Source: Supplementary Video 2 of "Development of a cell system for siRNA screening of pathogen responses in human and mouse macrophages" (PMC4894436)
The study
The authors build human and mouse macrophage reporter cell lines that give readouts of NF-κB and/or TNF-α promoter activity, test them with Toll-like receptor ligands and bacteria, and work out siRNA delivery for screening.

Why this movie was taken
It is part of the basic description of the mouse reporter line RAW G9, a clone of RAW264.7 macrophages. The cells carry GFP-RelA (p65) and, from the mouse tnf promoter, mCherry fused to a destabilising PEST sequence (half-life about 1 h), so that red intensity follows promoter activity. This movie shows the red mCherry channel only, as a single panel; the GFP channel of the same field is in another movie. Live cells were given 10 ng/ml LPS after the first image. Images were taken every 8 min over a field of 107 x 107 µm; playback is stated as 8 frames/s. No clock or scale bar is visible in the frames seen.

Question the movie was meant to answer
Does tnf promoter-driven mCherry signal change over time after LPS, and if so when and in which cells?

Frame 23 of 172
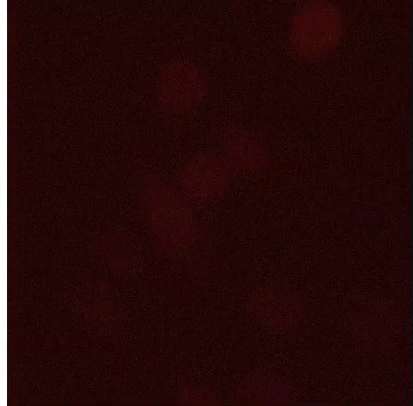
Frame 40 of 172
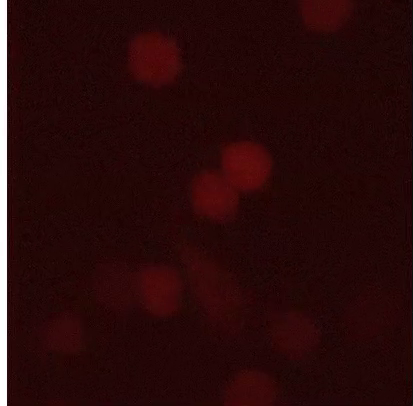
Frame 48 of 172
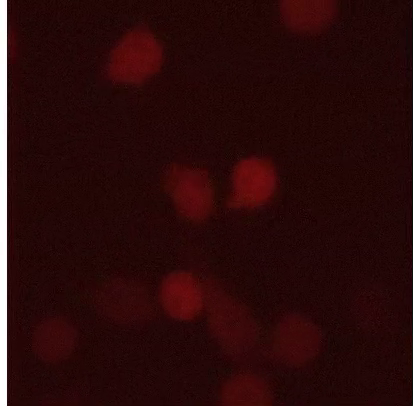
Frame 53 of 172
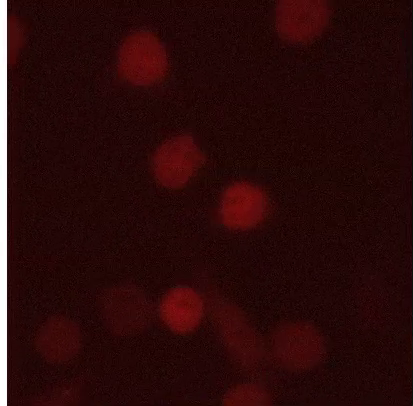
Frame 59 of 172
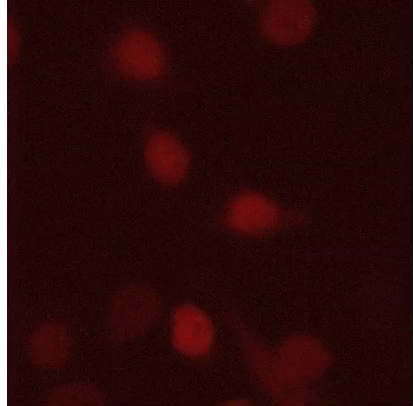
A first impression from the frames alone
Onset is clustered in time but decline is dispersed over many hours. Seen: separated cells become visibly brighter in the same window (about frames 23-40). Their declines do not coincide: the former contact partner weakens early, the second bright cell fades from about frames 88-90, the compact cell stays bright to about frame 157, and the rounded lower-right cell is still moderately bright at the end. Inference: onset is set by the shared stimulus, whereas termination may be set cell by cell, for example by A20/IκB feedback, tolerance chromatin, mRNA decay or autocrine TNF. Population averages would show this as one slow decay.

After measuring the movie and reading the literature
Most macrophages dim together; one stays lit
After LPS, eight tracked macrophages switched on a TNF reporter within about two and a half hours of one another; five later dimmed nearly together once cell shape was corrected for, and only one stayed bright by every measure.

What cannot be answered comes first. The other two movies are the same field, so there is no replicate and no unstimulated control, and my nuclear RelA proxy was too crude to relate fading to RelA pulses. No mechanism is tested.

RAW G9 macrophages given LPS turn on a short-lived red reporter from the tnf promoter. The first reader saw a shared start, a scattered finish, and inferred an off-switch set cell by cell. I outlined cells in the green channel and used it to correct red for thickness and focus.

The start is clustered: 8 of 8 measured responders reached half-rise between 4.1 and 6.7 h.

The finish is more scattered over all eight cells, as the reader said. But in 5 of 8, including the three bright cells whose order the reader described, the corrected signal fell to 75% of peak at 11.9-13.9 h, as tightly as those cells rose (SD 0.7-0.8 h, split frames). The contact partner's early dimming coincides with it spreading. The compact cell looks persistent because its peak is highest; it loses over 40% of its red by frame 150 with its green undiminished.

This depends on the measure. Uncorrected mean red gives those five a fall SD of 1.3-1.9 h, a disc-only ratio 2.6 h, and one cell (E) crosses early in the all-frames ratio. Persistence narrows likewise: only the lower-right cell is sustained by ratio, mean and upper red (.82-.89 of peak, 1 of 8). The dim lower-left cell is sustained only by ratio, and the weak responder only by mean and upper red. Bleaching cannot explain the lower-right cell, which stays flat while another in the same frames falls from 83 to 29.

Slower risers tended to persist (rho .90 by ratio, .69 by mean red, n=8), but without the two latest risers this is .77 (p .07), or .49 (p .33) when aligned to each cell's own rise. Treat it as a lead.

The source paper plots only population mCherry, peaking at 16 h (Fig. 3c); these eight peak near 10 h on average and may be atypical. Figs 1, 2 and 4 and the supplement show no single-cell comparison. The nearest paper opened tracked the same kind of reporter in single cells and found variation mainly in magnitude rather than timing; another found reporter decline in 'most' wild-type cells. So uneven single-cell tnf reporter courses are known, and little here is new.

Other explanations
1. Cell-by-cell termination, the reader's inference: about 0.25. For: over all 8 cells fall SD (2.6-3.0 h, G uncrossed) exceeds rise SD (0.8-0.9 h), and G differs by every measure. Against: in 5 of 8 the corrected fall is as tight as the rise. Mechanism untested.

2. Spreading, focus and thickness explain all the dispersion: about 0.1. For: B's early dip and C's late fading come with lower GFP. Against: ratio still separates B (.19) from G (.86).

3. Bleaching or display rescaling: below 0.05. Against: G stays at 45-48 while C falls 83 to 29 in the same frames.

4. The GFP reference itself changes (rela promoter; RelA induction reported in PMC7018708), so the ratio creates or hides differences: contributes, about 0.3. For: F and H swap between sustained and falling depending on the measure; summed GFP rises in G and falls in H. Against: G and B keep their places in every measure.

5. Segmentation and overlap: contributes, about 0.2. D after frame 97, E near frames 30-70 and F in some frames are compromised.

6. Division diluting reporter: not seen in A-C; the top edge cell is two-lobed near frame 118 and was excluded.

These overlap and do not sum to 1.

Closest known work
Nearest: PMC7018708 (opened), quorum licensing. Same: EGFP-RelA and Tnf-promoter mCherry-PEST, single cells tracked for a day after LPS; activation 'varied primarily in magnitude rather than timing'; low responders; contact unrelated. Its peak times are 18 ± 5 h (sTNFR plus LPS) and 16 ± 2 h (high density, LPS). Differs: later peaks; the passages I read do not compare rise spread with decline spread or link slow rise to persistence. Its trajectory figures could not be viewed, so they may already show it.

PMC5431130 (opened): EGFP-p65 and TNF-promoter mCherry in iBMDM, 500 ng/ml LPS. mCherry peaks near 450 min then decreases 'in most WT cells', which already implies exceptions; first RelA pulse synchronous, later ones heterogeneous.

PMC10579967 (listing only): IFN-γ gene dynamics, different stimulus.

Source reference 19, on the same line, was not found by search and remains unchecked.

Left as new: only the weak rise-persistence link, and one clearly sustained cell.

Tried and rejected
GFP nuclear/cytoplasmic proxy located by the red peak and an early percentile ratio: too shape-dependent, so no RelA claim.

Summed red alone: fails where cells overlap.

Disc-only ratio: the disc moves between nucleus and cytoplasm; it gave A 10.7, B 11.5, C 13.6, D 13.9, E 7.5, F 9.7, H 19.6 h, and A-E fall SD 2.6 h, against my reading; it kept G (.85) and H (.79) highest and B (.23) and A (.29) lowest.

My earlier claim of two sustained cells: H fails by mean red (.53) and p90 (.59), level with D and E; narrowed to G alone.

Edge cells top and left-edge checked afterwards: ratio 0.35 falling to 0.28 by 14.8 h, uninformative. K and M not used.

